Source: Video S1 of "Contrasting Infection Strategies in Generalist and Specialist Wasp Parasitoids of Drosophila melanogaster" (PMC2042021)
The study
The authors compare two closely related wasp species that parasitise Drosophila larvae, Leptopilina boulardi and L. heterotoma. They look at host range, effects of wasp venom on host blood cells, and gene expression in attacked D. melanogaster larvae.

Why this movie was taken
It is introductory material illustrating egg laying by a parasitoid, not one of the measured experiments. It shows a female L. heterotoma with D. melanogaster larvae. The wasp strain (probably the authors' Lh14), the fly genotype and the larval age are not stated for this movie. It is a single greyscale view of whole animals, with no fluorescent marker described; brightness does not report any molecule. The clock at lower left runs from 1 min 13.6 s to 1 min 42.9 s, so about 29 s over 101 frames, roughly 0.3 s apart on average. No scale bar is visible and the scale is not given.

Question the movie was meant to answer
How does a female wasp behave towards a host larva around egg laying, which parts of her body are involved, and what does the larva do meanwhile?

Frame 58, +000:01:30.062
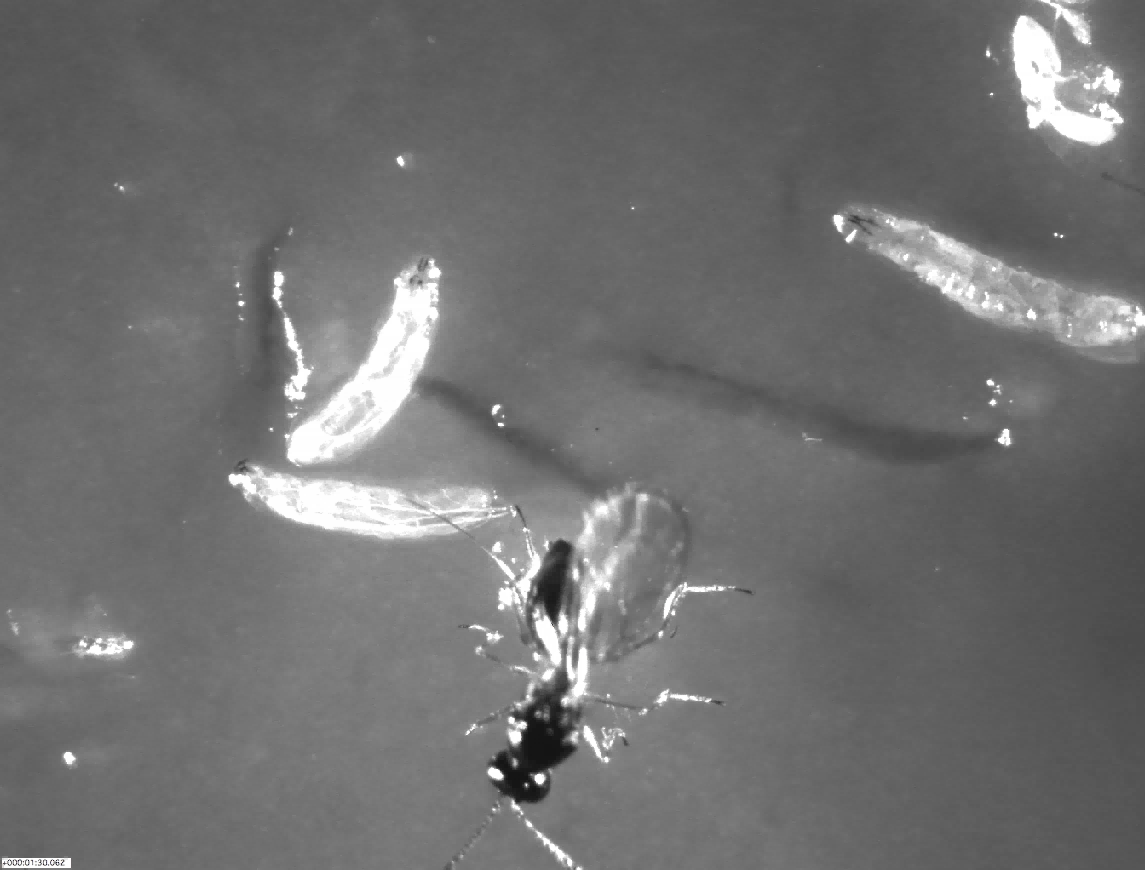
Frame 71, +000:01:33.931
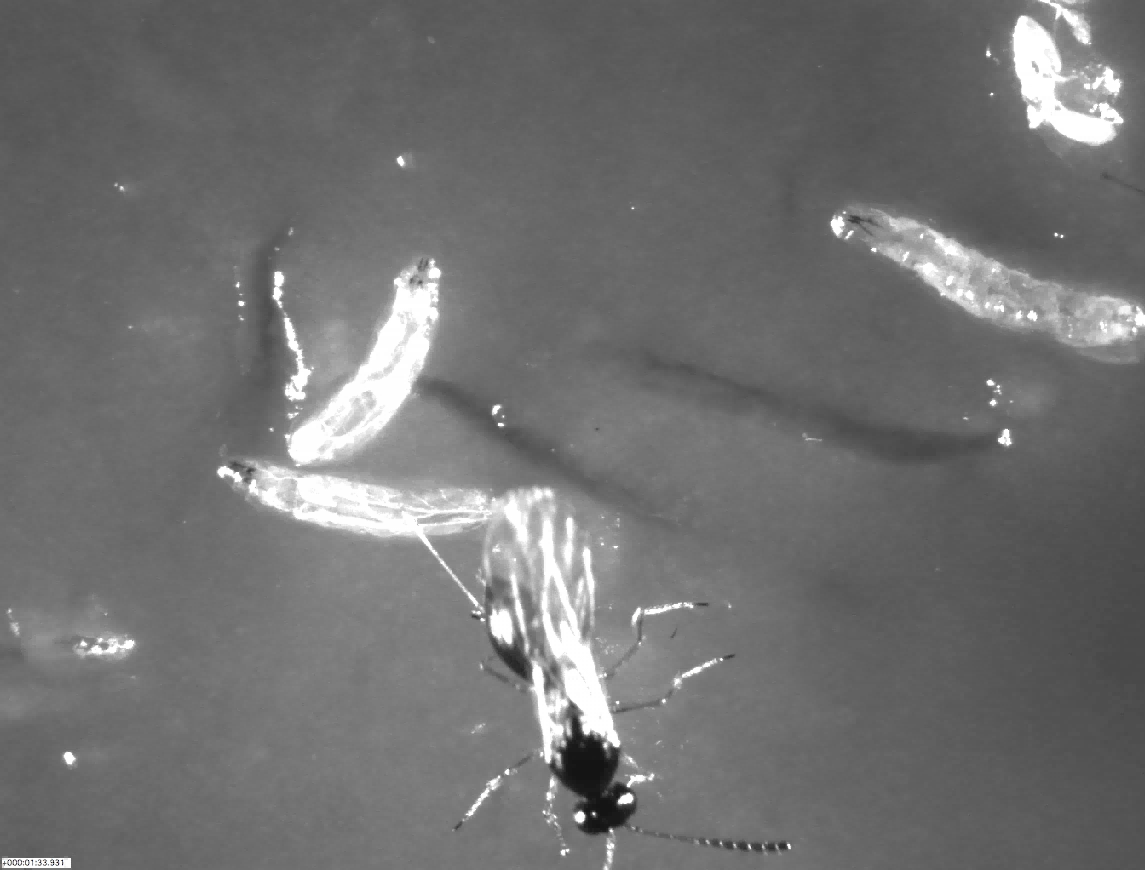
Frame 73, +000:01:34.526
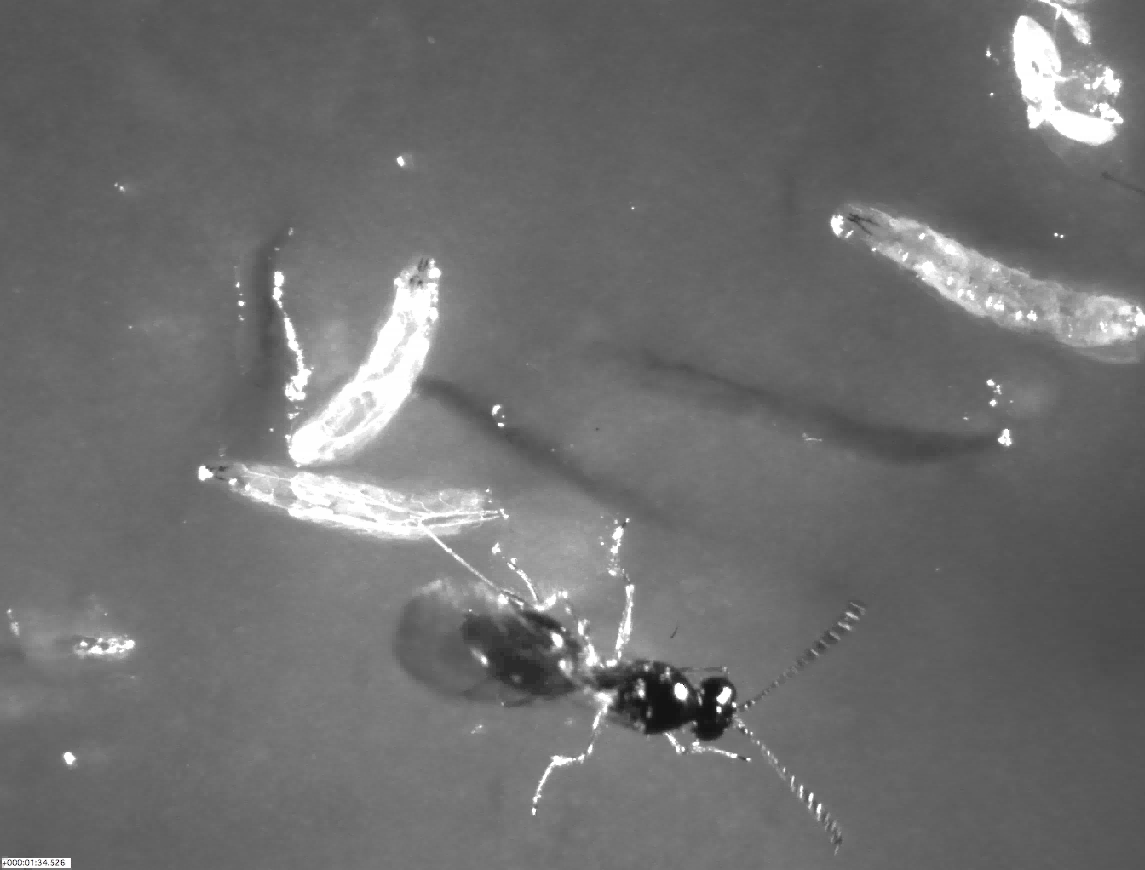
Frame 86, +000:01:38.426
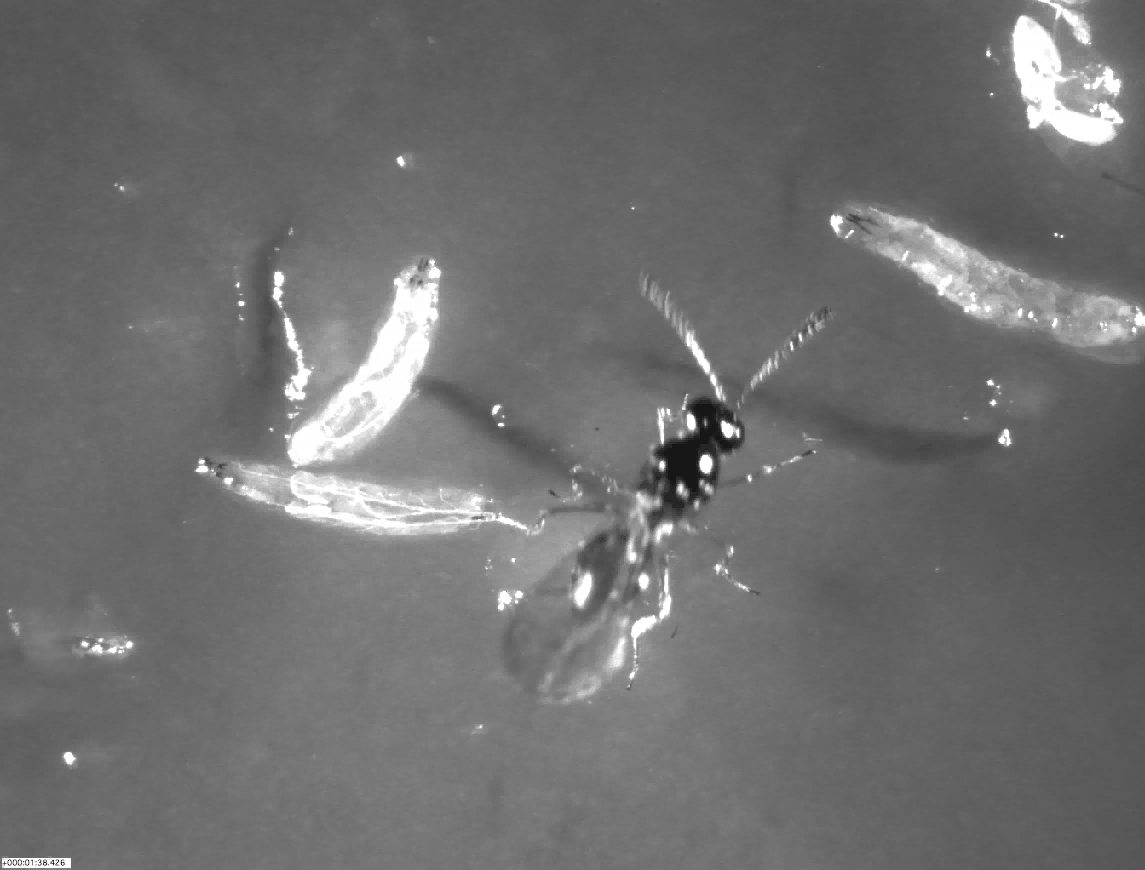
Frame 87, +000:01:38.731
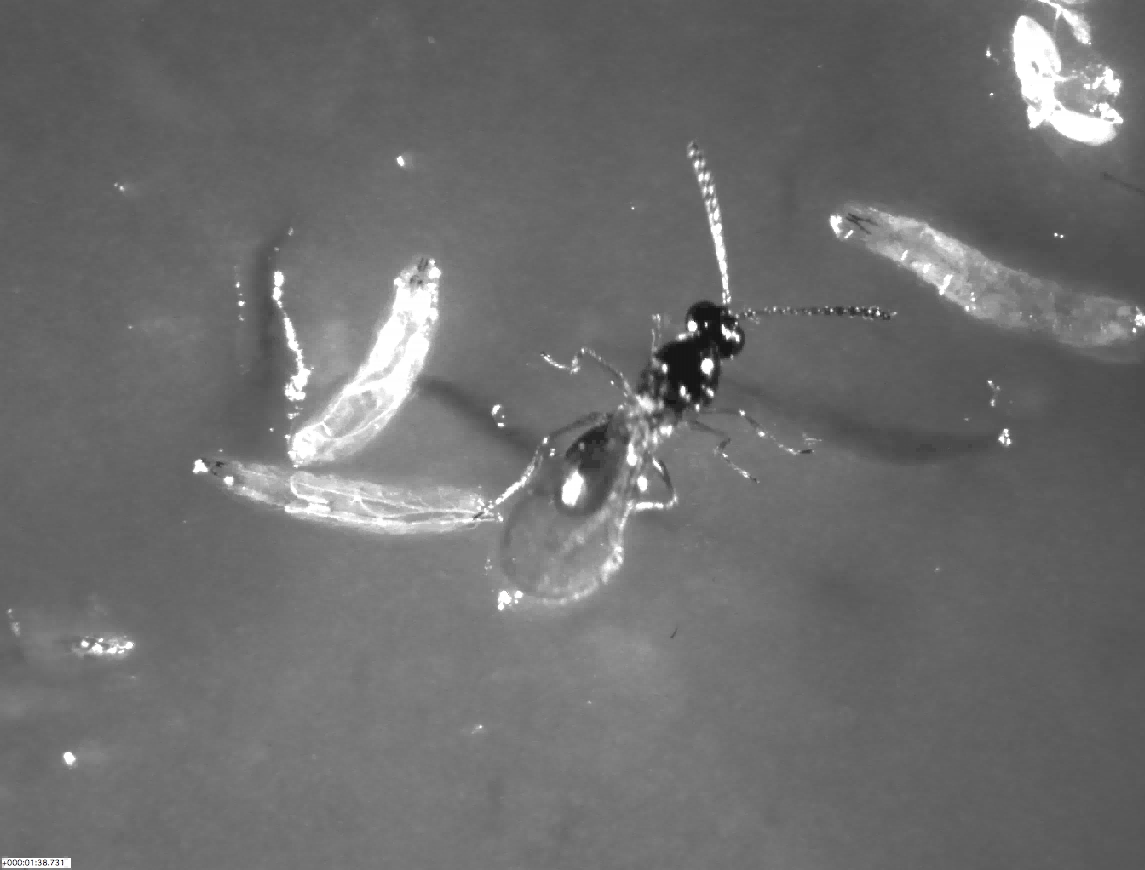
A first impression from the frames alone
The female swings around a fixed anchor in the host without losing the link. Frames: from about 1:33 to 1:35 her body heading changes by well over 45 degrees and her feet are replanted. The thin strand keeps meeting nearly the same place on the flank, keeps a similar length, and does not visibly drag the larva. Knowledge: Leptopilina has a slender ovipositor and a reported ovipositor clip that holds the host. Inference: the ovipositor acts as a flexible, possibly twistable tether locked at the cuticle, so the wasp can reorient before withdrawal. The background mentions neither attachment nor body turning. The pivot could unwind twist, loosen the clip, or simply be a turn to leave.

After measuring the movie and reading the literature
Wasp turns around while still joined to larva
In one filmed attack, a parasitic wasp whose egg-laying tube was still joined to a fly larva turned her body by about 137 degrees in roughly 3 seconds, while the tube and larva barely moved, and the tube was seen free about one and a half seconds later.

What cannot be tested comes first. This is one turn by one wasp in the paper's only movie, seen from above at 0.3 s per frame. Whether a clip holds the tip, whether the shaft twists and whether turns reliably precede release cannot be decided here.

The movie shows a female Leptopilina heterotoma joined to a largely still Drosophila larva by a thin, straight strand. It is very probably her ovipositor: unjointed, separate from six visible legs in frames 74-80, and free-ended and tapering in frame 84. The worry about legs was partly right: a hind leg lies along it in 68-70, and a hind foot sits near the old contact in 83-84.

The turn is larger than first reported. Heading goes from about 100 degrees at frame 69 to 17 at frame 73 and -37 at frame 79, 137 degrees in about 3 s. In the ten of twelve frames where the strand could be fitted, its angle was 47 +/- 3.6 degrees and its crossing of the larval outline stayed within 13 px, about 4% of larval length. The fit dropped towards background in frames 81 and 85, with no strand visible.

So she does not swing around the host. Her body turns about the base of her own ovipositor, which passes from her right side, past straight back, to her left, a sweep of 138 degrees. The flank contact is only where the strand crosses the outline; the line runs on over or into the larva. The crossing slid along the body before the turn, and true entry is not visible.

Several results weigh against a special release movement. Heading swung back to about 25 and 16 degrees in frames 81-82, just before the free tip is seen. A turn of about 83 degrees in the opposite sense happened early on, at frames 19-21. Simply starting to leave is the plainer account. The abdomen looks narrow before the turn and broad after it, suggesting roll, but segmentation failed and I could not measure it.

The source paper uses the video only to illustrate egg laying; the figures and supplement opened do not show it. A clip for gripping larvae is published for this species, by title, and shown in L. boulardi; a mobile ovipositor base on an anchored shaft is described in a chalcid. What is left is one measured whole-body turn, a neat instance of a known capacity. Side-view, high-speed filming of many attacks would settle the rest.

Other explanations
1. A leg, not an ovipositor: for it, a hind leg lies along the strand in 68-70 and a hind foot sits near the old contact in 83-84; against it, six other legs in 74-80 and no joint. 0.05. 2. Silk, mucus or haemolymph thread: against it, straightness and a stout tapering free tip in 84. 0.03. 3. Tip lodged by friction with no clip: cannot be excluded; needs high magnification or fixed pairs. 0.5. 4. Ordinary turn to leave, with no unlocking function: favoured; supported by the opposite turn at 19-21 (131 vs 48 deg). 0.75. 5. Movie artefact: no identical consecutive frames in 2-101, small drift, near-background fit when no strand is present. Below 0.02.

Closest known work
Nearest opened on the host side: PMC3808285 (passages), L. boulardi on D. melanogaster: shows the barb-like ovipositor clip, believed to prevent removal from struggling larvae, and a crawling larva pulling the attached wasp. Same: attachment by ovipositor. Different: other species, no wasp turn or tether geometry in what I read. PMC4605743 (opened): L. heterotoma ovipositor sensilla; cites van Lenteren et al. 1998 on the L. heterotoma clip, 'a structure to grip escaping host larvae' (title only, paper not available). PMC10408236 (passages): chalcid; terebra bends and rotates at its base while anchored at the puncture, metasoma rotated up to 35 deg from the body axis; cites Sampalla et al. 2018 on L. heterotoma ovipositor bending (title only). PMC12376389 (opened): partial terebra rotation in an encyrtid. PMC5014030 (opened): ichneumonid clings to and repositions a spider by its ovipositor. Left as new: one measured whole-body turn of 137 deg with the shaft held still, passing from right to left side. Ten searches found no such description, but the older Leptopilina behaviour papers were out of reach.

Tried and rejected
Tests that could not be run: side view, clip engagement, shaft twist, and whether turns reliably precede release (one event only). Abdominal roll: tried by segmentation, failed. Strand as leg: rejected for 74-80, partly true for 68-70. Fixed point on the flank: rejected as stated. Swinging round the host anchor: rejected. Unconstrained line fit locked onto legs in several frames including 60-61 and 77-78; constrained fit with background lines used instead, still failing in 72 and 78. Repeat at 19-21: turn present, strand not visible. Second insertion at 86-95 near the tail: dark link seen, could be foot or ovipositor, undecided.

